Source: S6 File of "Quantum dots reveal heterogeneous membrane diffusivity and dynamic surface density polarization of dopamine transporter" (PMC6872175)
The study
The authors tag single membrane proteins on living cultured cells with quantum dots (Qdots), small bright fluorescent crystals, and track how they move in the plasma membrane. The main subject is the dopamine transporter, DAT.

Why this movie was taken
It is a comparison for the DAT recordings, made with a different protein, the D2 dopamine receptor (D2DR), a presynaptic partner of DAT. HEK-293T cells express D2DR with an HA tag. Surface receptors were labelled with the biotinylated ligand IDT772 (500 nM, 10 min), then streptavidin Qdots emitting at 605 nm (0.1 nM, 5 min). Bright spots are Qdot signal; no other cell marker is described. Single panel, spinning disk confocal, at the cell-coverslip interface. The caption gives 33 Hz for 1 minute; the printed clock runs from 00:00 to 00:59. Scale bar 10 µm. The figure legend and text disagree on which panels show ligand or antibody labelling; the movie caption says ligand.

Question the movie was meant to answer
Where on the cell surface are the labelled D2 receptors, and how do they move over one minute?

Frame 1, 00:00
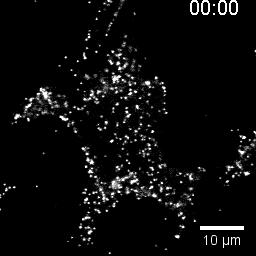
The D2 dopamine receptor is a seven-helix, Gi/o-coupled receptor; in dopamine neurons it acts as an autoreceptor, sensing released dopamine and restraining further release. Here HEK-293T cells make it without a synapse, so the host cell's membrane, cortical actin and endocytic machinery set where it sits and how it moves. Biotinylated IDT772 binds the receptor, and a streptavidin Qdot too large to cross the membrane caps the ligand from outside. At 0.1 nM, Qdots probably report only a fraction of the receptors. The minute ahead tests whether these receptors diffuse freely, are confined, or stay put.

At the start, receptors are spread over most of the adherent surface as many separate puncta, and their distribution sketches the cells. They line the margins, string out along thin processes at the top, probably filopodia or retraction fibres, and crowd into brighter patches in the side extension and along the lower concave edge, while part of the central footprint is sparse. Nearly empty glass between cells argues that most Qdots are cell-bound. The patches could be receptor clusters, folded or overlapping membrane, or endocytosed Qdots; the sparse area could reflect poor probe access beneath the cell. One frame cannot separate these or reveal mobility.

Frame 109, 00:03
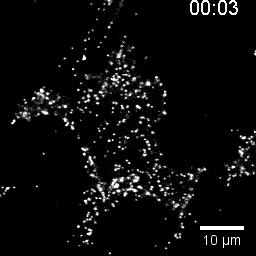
D2 receptors are moving within the plasma membrane while the cells keep their shape. In three seconds the puncta rearrange across the footprint, in the side extension and along the thin processes, yet the margins and the overall density pattern hold. Isolated Qdots on bare glass stay in place, so stage drift is not the cause. Lateral diffusion is the likely driver: at about 0.1 µm²/s, typical of many GPCRs in other work, a free receptor would wander roughly a micrometre in this time. Qdot blinking also makes spots vanish and reappear, so individual paths are uncertain here.

Mobility looks mixed. Some puncta, including several on the right margin, remain near their starting positions, perhaps held by cortical actin or clathrin-coated pits. The patch above the lower concave edge persists while its contents reshuffle into more distinct spots. That weakens the idea of one rigid aggregate and favours several labelled receptors in folded or crowded membrane, though endosomes remain possible.

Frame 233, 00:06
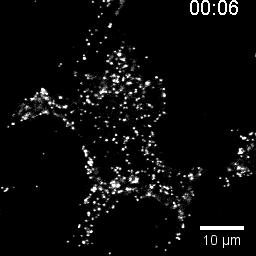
D2 receptors keep exchanging positions within a membrane whose layout stays fixed, as expected if lateral diffusion, not cell movement, drives the change. In the central footprint most puncta have left their earlier sites after three to four seconds, but roughly a third of the sites are still occupied, far more than chance overlap would give. A mobile majority and a slow or immobile minority therefore share this membrane. The margins hold, and Qdots on bare glass stay put.

The slower population also shows elsewhere. Puncta on the right margin persist near their earlier positions, and two bright foci above the lower concave edge stay in place while their outlines fluctuate. This fits receptors lingering in pits, actin-bounded domains or folded membrane, with neighbours coming and going; steep membrane at an edge could also hide vertical movement.

The sparse zone inside the left margin remains sparse despite mobile receptors around it. Since labelling took minutes, free diffusion should probably have begun to fill it, so membrane out of focus or a diffusion barrier now seems at least as likely as poor probe access. Nothing here shows internalization.

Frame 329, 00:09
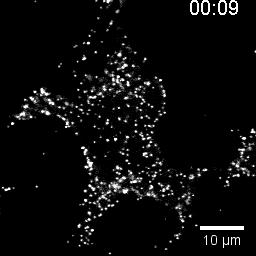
D2 receptors continue to exchange positions by lateral diffusion while the cells hold their outline. Puncta in the central footprint reshuffle repeatedly over this interval, so movement here is continual, although crowding and blinking still prevent matching of most receptors.

The left margin behaves differently. Its string of puncta, including one bright spot midway, persists throughout, which fits receptors held there or diffusing mainly along a steep edge. In the otherwise empty stretch below the side extension, a single receptor appears about a second into the interval and slides nearly a micrometre up the edge over two seconds, a first sign that the edge membrane is continuous there. Above the lower concave edge, the left focus remains while the right one loosens into separate spots. Its earlier compactness was therefore partly transient crowding, not a stable cluster.

On the lower right arm, signal at the tip draws back and then returns about a micrometre toward the neighbouring cell. Receptors probably come and go along a thin process, so process extension is not needed to explain this. The sparse zone inside the left margin still does not fill, keeping membrane out of focus or a barrier plausible.

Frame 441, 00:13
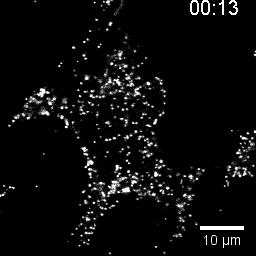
D2 receptors keep diffusing laterally, but their paths in the central footprint now seem to follow some structure. Over roughly the last two seconds, puncta line up as a shallow arc along the upper border of the sparse zone. Individual spots shift, yet the arc is still recognisable, and a looser string borders the zone's right side. A chance alignment should dissolve quickly at this mobility, so a membrane ridge, the rim of an area lifted off the glass, a contact between two cells or an actin-backed barrier is more likely. All remain guesses without a membrane marker.

The left margin keeps its puncta, including the bright midway spot, and the single receptor in the gap below the side extension stays on the edge as it wanders back and forth. On the right margin, signal redistributes while the line itself persists, which favours sliding along a steep edge over firm anchoring for some of these receptors. Bright puncta at the tip of the lower right arm advance no further, but faint signal appears one to two micrometres beyond it, in line with the neighbouring cell, so a thin process probably bridges the two. Isolated Qdots on bare glass remain fixed.

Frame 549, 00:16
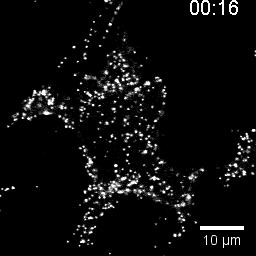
D2 receptors keep diffusing, and the arc above the sparse zone loosens within about a second. It does not vanish entirely: after two seconds a shorter row forms along the upper right part of the same border and lasts somewhat under a second. Individual alignments are therefore brief, but their return to one line suggests that mobile receptors meet a lasting edge there, beyond which they rarely appear. The sparse zone itself persists, and a loose string still borders its right side as individual spots shift. Membrane shape, access or a barrier could set that edge.

At the top, puncta now string out along the thin process where mostly a faint streak lay before. Receptors probably diffuse along this narrow membrane, and several lying close together, or slightly out of focus, would merge into such a streak; blinking could contribute. Above the lower concave edge, the bright right-hand focus has spread into a band along the margin, again favouring transient crowding over a fixed cluster. The left margin keeps its bright midway spot, consistent with slower or confined receptors.

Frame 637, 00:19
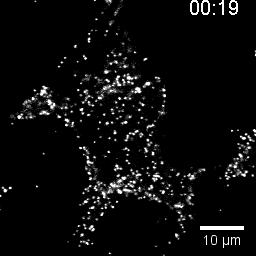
D2 receptors keep diffusing laterally, and in the central footprint membrane shape again seems to bias where they appear. A hooked string of puncta to the upper right of the sparse zone stays recognisable for roughly two seconds while its spots shift along it. It lies on the border where earlier alignments formed, which favours a lasting edge over chance, although each string is short-lived.

Along the left margin, receptors again enter the gap between the side extension and the lower string, and one of them wanders by less than half a micrometre along the edge. The edge membrane is probably continuous, letting receptors pass through while most signal stays on either side. The midway bright spot persists but looks less compact, weakening the case for a rigid cluster.

At the top, receptors behave as if confined to thin lines. Several to the left of the main process shift one to two micrometres along narrow oblique tracks, probably filopodia or retraction fibres too thin to see unlabelled. A few others, including one near the end of such a track, hardly move; these are immobilised receptors or Qdots stuck to glass.

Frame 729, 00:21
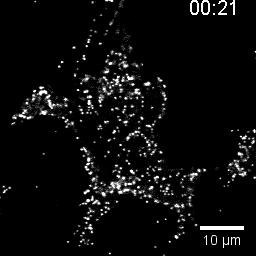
D2 receptors keep diffusing, and the boundary beside the sparse zone gains support. The hooked string at its upper right loosens for about a second, then puncta gather there again and curve into the string along the right side, forming an arch. Repeated regathering on one line fits an edge that mobile receptors rarely cross. A membrane fold, the rim of a lifted area or an actin-backed boundary could form it, though none is labelled.

On the left margin, the bright midway focus stretches into a streak and then separates into beads, as expected if several receptors slide along a steep edge, not if they form one rigid cluster. In the gap above, a single receptor stays on the edge throughout and wanders only about half a micrometre along it, so it is slow there but not fixed.

Below the concave edge, two kinds of Qdot now separate. One keeps exactly the same place, as if stuck to glass, whereas its fainter neighbour shifts along a short oblique line, fades and reappears on it. The second is probably bound to a receptor on a thin, unlabelled process.

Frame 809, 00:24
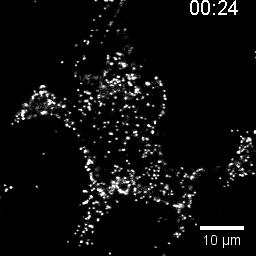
D2 receptors keep diffusing, and the arch beside the sparse zone is short-lived: it is still recognisable about half a second in, then breaks into scattered puncta within roughly another half second. The border it followed remains, because mobile receptors still do not spread into the sparse zone. The arch was thus probably a passing set of receptors along a more durable edge.

Above the lower concave edge, receptors in the dense patch rearrange over the last second or so into a ring about 3 µm across with a darker centre. They may outline a small bulge or lifted membrane area, though crowding could mimic this. The ring is too large for a clathrin-coated pit and is not evidence of internalization.

In the left-margin gap, the single receptor moves nearly a micrometre up the edge in the last second or so, supporting passage along continuous membrane. Below the concave edge, one punctum slides about 2 µm along an oblique line toward the cell while another stays behind on the same line, as expected for receptors on a thin process. The Qdot fixed to glass beside them does not move.

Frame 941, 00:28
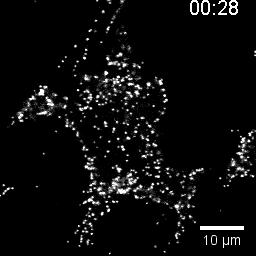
D2 receptors keep diffusing, and the ring above the lower concave edge does not last: its darker centre is still visible almost a second in, then fills with puncta and haze and stays filled. Transient spacing of crowded receptors therefore explains the ring better than the outline of a lasting bulge. The dense patch outlives it, so folded or overlapping membrane may still concentrate signal there. Beside the sparse zone, a curved string gathers once more along the upper right border about a second and a half in, then disperses, again marking an edge that receptors revisit.

Along the left margin, puncta now bridge much of the gap between the side extension and the lower string, strengthening the case for a continuous edge that receptors pass along. The sparse zone just inside it remains sparse.

At the upper left, single puncta become short oblique strings, as expected if receptors slide along thin, unlabelled processes. Below the concave edge, two puncta now sit about 2 µm apart on the same oblique line, each wandering along it, while the neighbouring Qdot on glass dims and brightens in place.

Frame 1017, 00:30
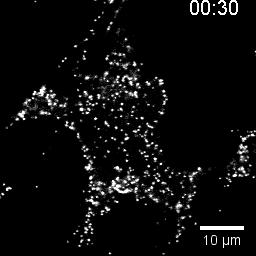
D2 receptors keep diffusing laterally, and the left margin now gives the clearest sign that its edge membrane is continuous. Within about a second, separate puncta in the gap below the side extension give way to faint streaks lying along the edge, then to beads again, and by 00:30 part of the gap has reopened. Receptors probably slide along this narrow edge, while the sparse zone just inside stays sparse.

A slow population also shows within the footprint. One bright punctum in the upper part of the sparse area stays within a few tenths of a micrometre while its neighbours rearrange. It still jitters more than the dimmer Qdots on glass, so it is probably a cell-bound receptor on a short tether and not a Qdot stuck below the cell. A focus just above the dense lower patch holds its place as its shape flickers. Pits, actin-bounded domains or small receptor clusters could hold such receptors; a Qdot bridging several biotinylated ligands could also slow them.

At the upper left, several puncta remain at or near their earlier sites, so only some signal there appears mobile.

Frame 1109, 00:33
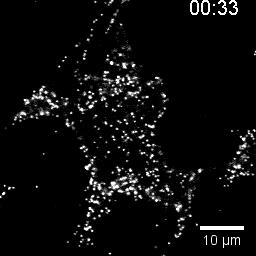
D2 receptors keep diffusing laterally, and the dense lower patch again mixes quickly: a bright crescent along its lower border breaks up within about half a second into scattered puncta, while the patch itself persists. Folded or overlapping membrane that briefly crowds receptors fits this better than a fixed scaffold.

The slow population stays put. The bright midway focus on the left margin holds its place, only fluctuating in outline, as does the focus in the lower right arm. Two dimmer puncta inside the sparse area stay as still as Qdots on bare glass. They could be Qdots stuck to the glass beneath the cell or receptors held firmly at it, so they do not show that ordinary membrane there is in focus and open to the probe. Such fixed puncta are, however, roughly ten times denser in this zone than on the glass outside, so simple random sticking to glass is not the whole explanation.

In the left-margin gap, a receptor slides most of a micrometre down the edge in the first second, lingers at one place for more than a second, then fades. Its arrival shows passage along the edge; its disappearance could be exit or blinking.

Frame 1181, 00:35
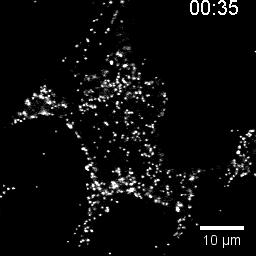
D2 receptors keep diffusing laterally, and on the left margin they now seem both to travel and to pause. Faint signal runs along the gap below the side extension, then sharpens about a second in into a compact focus that barely shifts for the next second; a brighter one just above it also settles. Both elongate along the edge, as expected if receptors slow or become transiently confined on a narrow strip, though a Qdot blinking back on could mimic arrest.

On the thin process at the top, signal alternates between beads and a streak roughly 3 µm long. Motion blur is unlikely to make so long a streak: at 33 Hz, a receptor diffusing at about 0.1 µm²/s, the median reported for D2 receptors by single-molecule tracking [PMC5913388], would move only about 0.1 µm per frame. Closely spaced receptors on the process, focus or video processing probably contribute.

A punctum in the upper sparse area stays almost fixed while its neighbours reshuffle, again indicating mixed mobility.

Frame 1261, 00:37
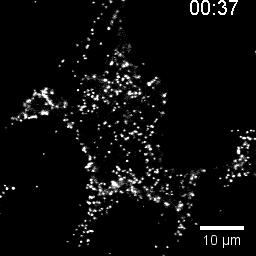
D2 receptors keep diffusing laterally, and the pause on the left margin below the side extension ends. The two compact foci there hold their places for roughly a second. The upper one then loosens into a dimmer cluster at the same site, and the lower one gives way to a few small beads along the edge. That fits several receptors sharing a confined stretch of membrane, with at least some of them leaving; because signal remains at the upper site, the site itself may outlast the individual visits. Qdot blinking could also dim these foci. Farther down, the bright midway focus stays put, so confinement probably lasts longer at some sites than at others.

In the side extension, receptors increasingly border a darker centre, and by 00:37 they trace much of its outline. They may follow steep edge membrane around a lifted or out-of-focus interior, but the earlier ring's quick loss argues for caution. Isolated Qdots on bare glass remain fixed, so drift does not explain these rearrangements.

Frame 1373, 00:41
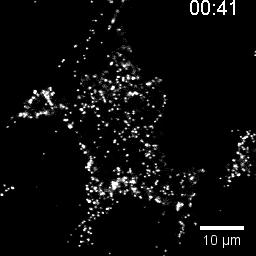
D2 receptors keep diffusing laterally, but some membrane sites now seem to gather them repeatedly. On the left margin below the side extension, the cluster that had loosened by 00:37 tightens at the same place over two to three seconds into a compact focus, which then persists. A lasting pit, actin-bounded domain or edge fold that mobile receptors enter and leave would explain this. Small beads just below it hold, then mostly fade, so exit and blinking cannot be separated.

The midway focus loosens, then re-forms as a streak along the edge, which suggests several receptors sharing a narrow strip.

In the side extension, haze partly fills the darker centre, yet by 00:41 receptors again trace the outline. This recurrence favours real membrane shape over chance, unlike the earlier ring. The bright focus in the dense lower patch and a punctum in the sparse area barely move while neighbours reshuffle, again supporting mixed mobility.

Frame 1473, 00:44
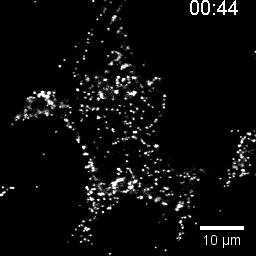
D2 receptors keep diffusing laterally, and some again fall into line above the sparse zone. A short string appears there after about two seconds, lengthens over the next half second, and by 00:44 forms an arch about 8 µm across. Similar alignments formed along this border earlier. Recurrence favours a lasting membrane feature, perhaps a ridge, lifted rim or cell contact, whose edge receptors meet but rarely cross.

On the left margin below the side extension, the compact focus stretches along the edge within about a second and a half, then separates into beads as signal extends through the gap. Receptors probably leave this site along continuous edge membrane, supporting temporary confinement over permanent anchoring, though blinking may contribute. At the midway site the brightest signal shifts more than a micrometre down the edge early in the interval, as a group of separately moving receptors would.

The side extension partly fills with haze, then regains its darker centre. One punctum in the sparse area stays almost fixed, so mobility remains mixed.

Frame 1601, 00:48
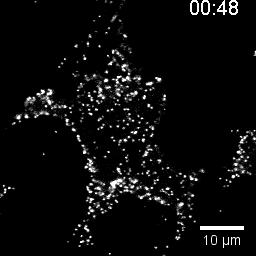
D2 receptors keep diffusing laterally, and the left margin now carries them in single file. From the side extension down to the midway site, beads line the edge throughout these three to four seconds, changing spacing while the chain holds. Receptors probably diffuse along a continuous strip of edge membrane, and the formerly compact upper site is now just part of that chain, again favouring temporary confinement. The midway cluster persists but is now mostly brightest about a micrometre farther down the edge than at the start of the movie, so it is a stretch that receptors share more than one fixed spot.

Above the sparse zone, the arc survives a little under a second, then breaks up, and a shorter, straighter row forms near the same level and lasts over a second. Mobile receptors still do not cross into the zone, so these rows probably line its edge. Another row higher in the footprint also appears and dissolves within about a second, a reminder that chance can align a few puncta in a crowded field.

The side extension again fills with haze before its outline partly returns, while the bright focus in the dense lower patch stays put.

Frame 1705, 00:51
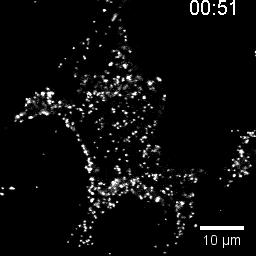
D2 receptors keep diffusing laterally, and the left-margin chain now outlasts every alignment in the interior. Beads change spacing along that edge for another three seconds without the chain spreading into the sparse zone, which fits motion channelled along a steep, continuous strip. At the midway site the broader cluster narrows along the edge, as several separately moving receptors would.

The row above the sparse zone bends into a slanted line within half a second, then scatters. Single rows are clearly transient, even though the zone they border stays free of mobile receptors. To the right of that zone, receptors gather over the last second and a half into a loop about 4 µm across, perhaps around a fold, but similar figures have proved brief.

In the dense lower patch, the bright focus broadens into haze by 00:51 yet remains the brightest site there, which fits a crowded membrane site better than one immobile receptor. Puncta fixed inside the sparse zone stay as still as the Qdots on glass, which dim in place, probably by blinking.

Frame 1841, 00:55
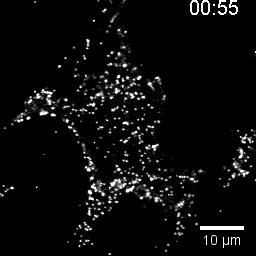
D2 receptors keep diffusing laterally, and interior patterns remain brief while the edges hold. The loop to the right of the sparse zone breaks up within about a second. A short row of puncta then takes its place and lingers for roughly two seconds, so a small fold may slow receptors there, though chance crowding remains possible.

The left-margin chain thins and opens gaps midway through the interval, yet the beads stay on the edge, as expected if traffic along this strip fluctuates. A faint punctum just inside it hardly moves. It is as still as a Qdot on glass, so it may be either an immobilised receptor or a Qdot stuck beneath the cell.

Beyond the tip of the side extension, faint puncta appear up to about 3 µm out, in line with it. Receptors have probably slid along a thin, unlabelled process, although blinking could reveal ones already there. In the dense lower patch, the bright focus keeps its place, fading slightly as its outline loosens and tightens, which supports a lasting site whose occupants change.

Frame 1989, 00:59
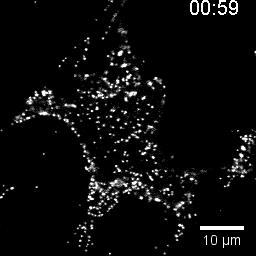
D2 receptors finish the minute still diffusing laterally within a nearly unchanged cell outline. Along the left margin, the chain opens a gap of nearly 2 µm about two seconds in, which narrows only slightly while its beads stay on the edge, consistent with receptors moving along continuous membrane. The midway cluster changes shape and its brightest part moves back up the edge. Just inside the margin, the sparse zone never fills, and several puncta stay fixed there, no more mobile than Qdots on glass.

To the right of that zone, a slanted row loosens and reappears near the same level, so a weak membrane feature remains likely. On a thin process at the upper left, one punctum had crept steadily away from the process tip at about 2 µm per minute since 00:06; it now slips back most of a micrometre. That speed matches actin retrograde flow in filopodia of other cells [PMC2518865], so this receptor was probably coupled to moving actin and then released.

Overall, labelled receptors occupy edges, thin processes and dense patches as well as the central footprint, with mostly mobile behaviour and local, often temporary confinement. Internalization remains undemonstrated.

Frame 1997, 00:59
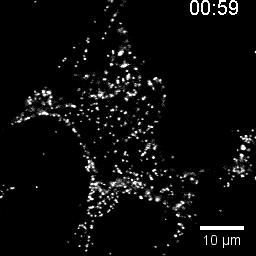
D2 receptors take only short diffusive steps in this last quarter of a second, so many puncta can be matched. In the central footprint, several shift by a few tenths of a micrometre while others hardly move. A free receptor diffusing at about 0.1 µm²/s, the median reported for D2 receptors by single-molecule tracking [PMC5913388], would wander roughly 0.3 µm in this time. The reshuffling seen over seconds is therefore probably mostly accumulated steps, with some blinking added. The two slow puncta inside the sparse zone stay put, as still as Qdots on glass, so they mark an immobile minority only if cell-bound.

To the right of that zone, the slanted row loses signal at its lower end, so it is a passing arrangement rather than a rigid line. The left-margin beads keep to the edge, and the midway cluster changes shape without leaving its site. Among isolated Qdots on glass, one dims and another brightens in place, as blinking would predict. The unchanged outline rules out cell movement as the cause.

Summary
D2 receptors in these HEK-293T cells move laterally in the plasma membrane, and cell shape and local structures probably decide where they linger. Externally bound Qdots report a fraction of the surface pool. At 00:00 receptors occupy the central footprint, margins, thin processes and dense patches. Within three seconds most interior puncta have left their sites while the outline holds, and this continues to 00:59; about a quarter of central sites stay occupied over three seconds and roughly a sixth over thirty, beyond chance. Median displacement of linked central puncta in a quarter of a second is about 0.14 µm, so the reshuffling is probably accumulated diffusion plus some Qdot blinking. Interior strings are brief, but arcs at 00:12–00:13, 00:17–00:22 and 00:44 form along the same border of a zone that mobile receptors scarcely enter. Edges last longer. The left margin has a gap at 00:00; single receptors slide into it from 00:08, it is partly bridged by 00:28–00:30, carries a chain of beads by 00:44–00:48, and thins again toward 00:59. Dense sites above the lower concave edge and midway along the left margin persist while their contents change.

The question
The movie answers this partly. Location is fairly clear: throughout the minute labelled receptors are spread over the footprint and concentrated along margins, processes and dense patches, with few Qdots on bare glass. Without a membrane marker, folded membrane cannot be told from true enrichment. Motion is clear: central puncta rearrange within seconds while cell outlines hold and Qdots on glass stay put. Most receptors are mobile, some pause, and a minority is immobile, similar to single-molecule work in which about 20% of D2 receptors were immobile and the median diffusion coefficient was 0.10 µm²/s [PMC5913388]. Crowding and blinking cut most tracks short, so exact coefficients and fractions remain open, and some fixed puncta may be Qdots stuck beneath the cell. The movie neither shows internalization nor compares D2DR with DAT.

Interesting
1. Receptors line the left margin in a chain that fills an earlier gap (00:00 versus 00:44–00:51), and single receptors can be followed sliding a micrometre or more along this edge. Edge membrane may channel diffusion, or its steepness may simply concentrate signal in projection. The chain is clear, the cause uncertain. Tracking with a membrane dye and 3D imaging would separate these.

2. Receptors on thin processes move back and forth in single file, but one at the upper left creeps about 1.8 µm away from the process tip between 00:06 and 00:55, at about 2.2 µm per minute, then slips back. Actin retrograde flow in HeLa protrusions runs at about 1.7–3.2 µm per minute [PMC2518865], so transient coupling to flowing actin is a good guess. The drift is clear, but it is one punctum. An actin marker and cytochalasin would test it.

3. The zone inside the left margin stays nearly free of mobile receptors all minute, with a sharp, stationary edge, yet it holds fixed puncta about ten times denser than those on outside glass. Most are as still as Qdots on glass; one brighter punctum jitters more, as a tethered receptor would. Lifted membrane above Qdots stuck to the substrate, or a barrier, could explain it. The exclusion is clear, its cause open. Interference reflection imaging and a small fluorescent HA probe would help.

